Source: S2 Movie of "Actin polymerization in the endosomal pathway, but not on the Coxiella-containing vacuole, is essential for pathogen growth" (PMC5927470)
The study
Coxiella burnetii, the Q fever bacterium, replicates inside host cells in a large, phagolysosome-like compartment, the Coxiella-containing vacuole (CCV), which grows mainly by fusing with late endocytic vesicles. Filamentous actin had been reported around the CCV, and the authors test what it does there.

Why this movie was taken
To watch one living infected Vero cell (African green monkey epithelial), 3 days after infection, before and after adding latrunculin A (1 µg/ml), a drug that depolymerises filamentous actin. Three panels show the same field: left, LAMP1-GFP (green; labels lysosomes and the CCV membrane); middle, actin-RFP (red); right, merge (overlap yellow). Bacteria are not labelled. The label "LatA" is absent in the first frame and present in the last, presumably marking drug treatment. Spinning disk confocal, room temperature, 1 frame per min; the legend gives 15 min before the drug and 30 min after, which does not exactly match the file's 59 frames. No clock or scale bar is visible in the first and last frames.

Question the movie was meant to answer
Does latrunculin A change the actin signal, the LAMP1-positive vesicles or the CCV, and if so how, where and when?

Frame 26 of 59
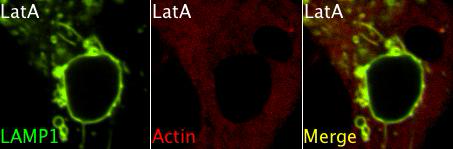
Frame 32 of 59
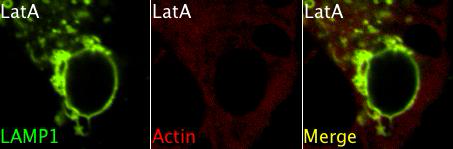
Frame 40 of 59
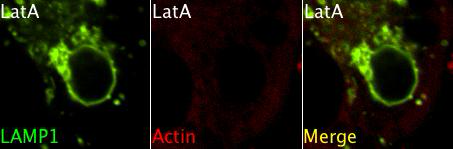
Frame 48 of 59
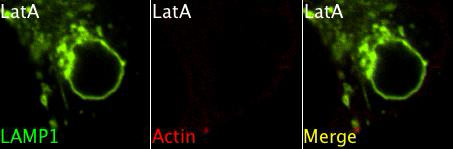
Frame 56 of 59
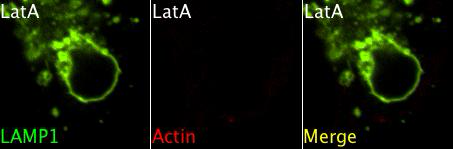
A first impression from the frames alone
The CCV shrinks steadily after actin loss instead of only stopping growth. The lumen cross-section is steady for the first quarter-hour, then falls from about four minutes after the drug label and ends almost 40% below its starting size. The LAMP1 rim stays closed throughout. A simple block of incoming fusion predicts a static vacuole, so shrinkage implies net loss of membrane or fluid, or loss of a cytoskeletal force holding the vacuole distended. Two probable focus shifts (frames 16 and 44) distort the size, but planes soon after each still differ by about a third. The background asks whether the CCV changes but does not predict shrinkage. The cause is inference.

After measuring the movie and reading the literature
Bacterial vacuole's cross-section shrinks after actin is dissolved
In the one cell filmed, the optical slice through the Coxiella vacuole became about a third smaller in the half-hour after a drug dissolved the cell's actin, but with one plane and no untreated control the film cannot tell lost volume from a change of shape, position or focus.

Three tests this finding needs cannot be run here: vacuole volume (no z-stack), lumen content (no dye) and a vehicle control. It rests on 1 of 1 treated cell; the only other movie is untreated, about 2 min long and shows part of a wall.

What is seen: the Coxiella vacuole ends smaller in the imaged slice. Its section is flat before the drug at 2940 ± 50 px2 and is 1865 in the last frame. The course is not steady. A jump at frames 15-16 enlarges it by 16%. At frame 18, the first labelled as drug, the cell edge retracts and dents it. It rebounds above baseline by frame 22, falls 27% to frame 33, pauses, falls again, jumps up at frame 44 and declines slowly. Planes just after the two shifts differ by 31%.

Focus and tilt contribute. The upper wall blurs from frame 27, and the nucleus loses section too after frame 39, so the late fall is not specific to the vacuole. Against focus explaining everything, the nucleus stays within about 7% in frames 20-38 while the vacuole loses 26%, and the free wall never broadens, a weak test because it hardly saw the first jump.

Fig 2B's 0, 10 and 25 min panels are frames 14, 30 and 50: about 45 s per frame, drug near frame 17, shrinkage starting about 4 min later.

What is untested is the cause. A flattened vacuole relaxing upward would fit constant volume with about 1.4-1.8 times more height; it plainly follows cell shape, its lower wall retreats 3-4 um and it ends rounder. But in the first fall it became more elongated in plane (aspect 1.08 to 1.30), and the nucleus did not shrink then. Export is nearly as likely: LAMP1 tubules leave the wall in frames 25-36, though they were not counted and short spikes precede the drug.

The source paper prints the smaller vacuole in Fig 2B without comment, and plots vacuole collapse after 24 h of Arp2/3 inhibition (Fig 8); it cites small vacuoles under latrunculin B. Its fixed cell at 10 min LatA still has a spacious vacuole (S3 Fig). Latrunculin enlarges early endosomes. What remains new is a minute-scale section curve in one cell. Z-stacks with a vehicle control would settle it.

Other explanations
1. True volume loss by export of membrane and fluid with fusion stopped (about 35%). For: LAMP1 tubules extend from the wall in frames 25-36, during the first fall; nucleus steady then; free-wall rim stays sharp; source reports CCV collapse after 24 h CK-666. Against or missing: short wall spikes also exist before the drug (frames 1, 2, 7) and tubules were not counted; thin tubules carry little lumen; if shape were kept, volume would have to fall about 40-60% in about 30 min; no z-stack or lumen dye.
2. Mainly focus drift, tilt or sinking of the CCV relative to the plane (about 20%). For: jumps of +16-19% at frames 15-16 and about +19% at 42-44; upper wall blurred from frame 27; nuclear section drops after 39. Against: free-wall sharpness does not degrade (weak test); the decline resumes after each reset; post-shift planes differ by 31%; nucleus within about 7% in frames 20-38.
3. Drug-independent effect of handling, light or osmotic change at medium addition (about 5% as sole cause; no vehicle control). For: transient retraction at frame 18. Against: flat baseline for 15 frames at the same temperature and illumination.
4. Crowding by the dark actin-negative, LAMP1-negative compartment that appears at upper right from frame 21: not measured over time; it lies away from the lower wall, where most retreat occurs. Not given a separate probability.

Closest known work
Nearest opened: PMC5927470 (source). Same: CCV becomes smaller when actin assembly is blocked (CK-666, Fig 8). Different: 24 h, fixed cells, Arp2/3 inhibitor, counted in at least 60 cells per experiment. Left as new: only a minute-scale time course of section area after LatA, in 1 cell. PMC2747940 (Aguilera 2009): could not be opened; the source says latrunculin B gives aberrantly small CCVs; timing unchecked. PMC5053435 (opened): VASP knockdown gives smaller Coxiella vacuoles and actin is proposed to give structural stability and space; slow, siRNA. PMC6331085 (opened): microtubule drugs give small vacuoles. PMC5401879 (opened): nothing on actin drugs in the passages found. PMC3380866 (opened): LatA for 10 min ENLARGES early endosomes, the opposite sign. PMC8669492 (opened): latrunculin increases lysis of Chlamydia inclusions; here the LAMP1 rim stays closed. PMC5974301 (opened): disrupting the perinuclear actin cap raises nuclear height; precedent for relaxation, but in nuclei. PMC11542918 (opened): actin loss makes giant vacuoles in suspended, not adherent, cells over hours.

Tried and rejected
Threshold 120 for the lumen (leaks late) and frame 43 (trace leaks). Rim width as a focus meter: barely moved at the frame 15-16 jump, so its constancy is weak evidence. In-plane rounding as proof of relaxation: rejected for the first fall, when aspect rose from 1.08 to 1.30. My first statement that the nucleus stayed within 3% used endpoints only; the range is about 7%. My first statement that the upper wall blurs only from frame 36 is corrected to frame 27. Measuring the dark compartment over time: it merges with the CCV shadow in most frames. Nuclear area after frame 50 and CCV shadow after frame 44: RFP too dim. Duplicate frames: none. Bleaching or display scaling as cause: field green is nearly steady (about 25-29 in most frames; 21.8 and 18.7 at the two shift frames 16 and 44) and the low threshold gives the same fall, though rim GFP does dim.

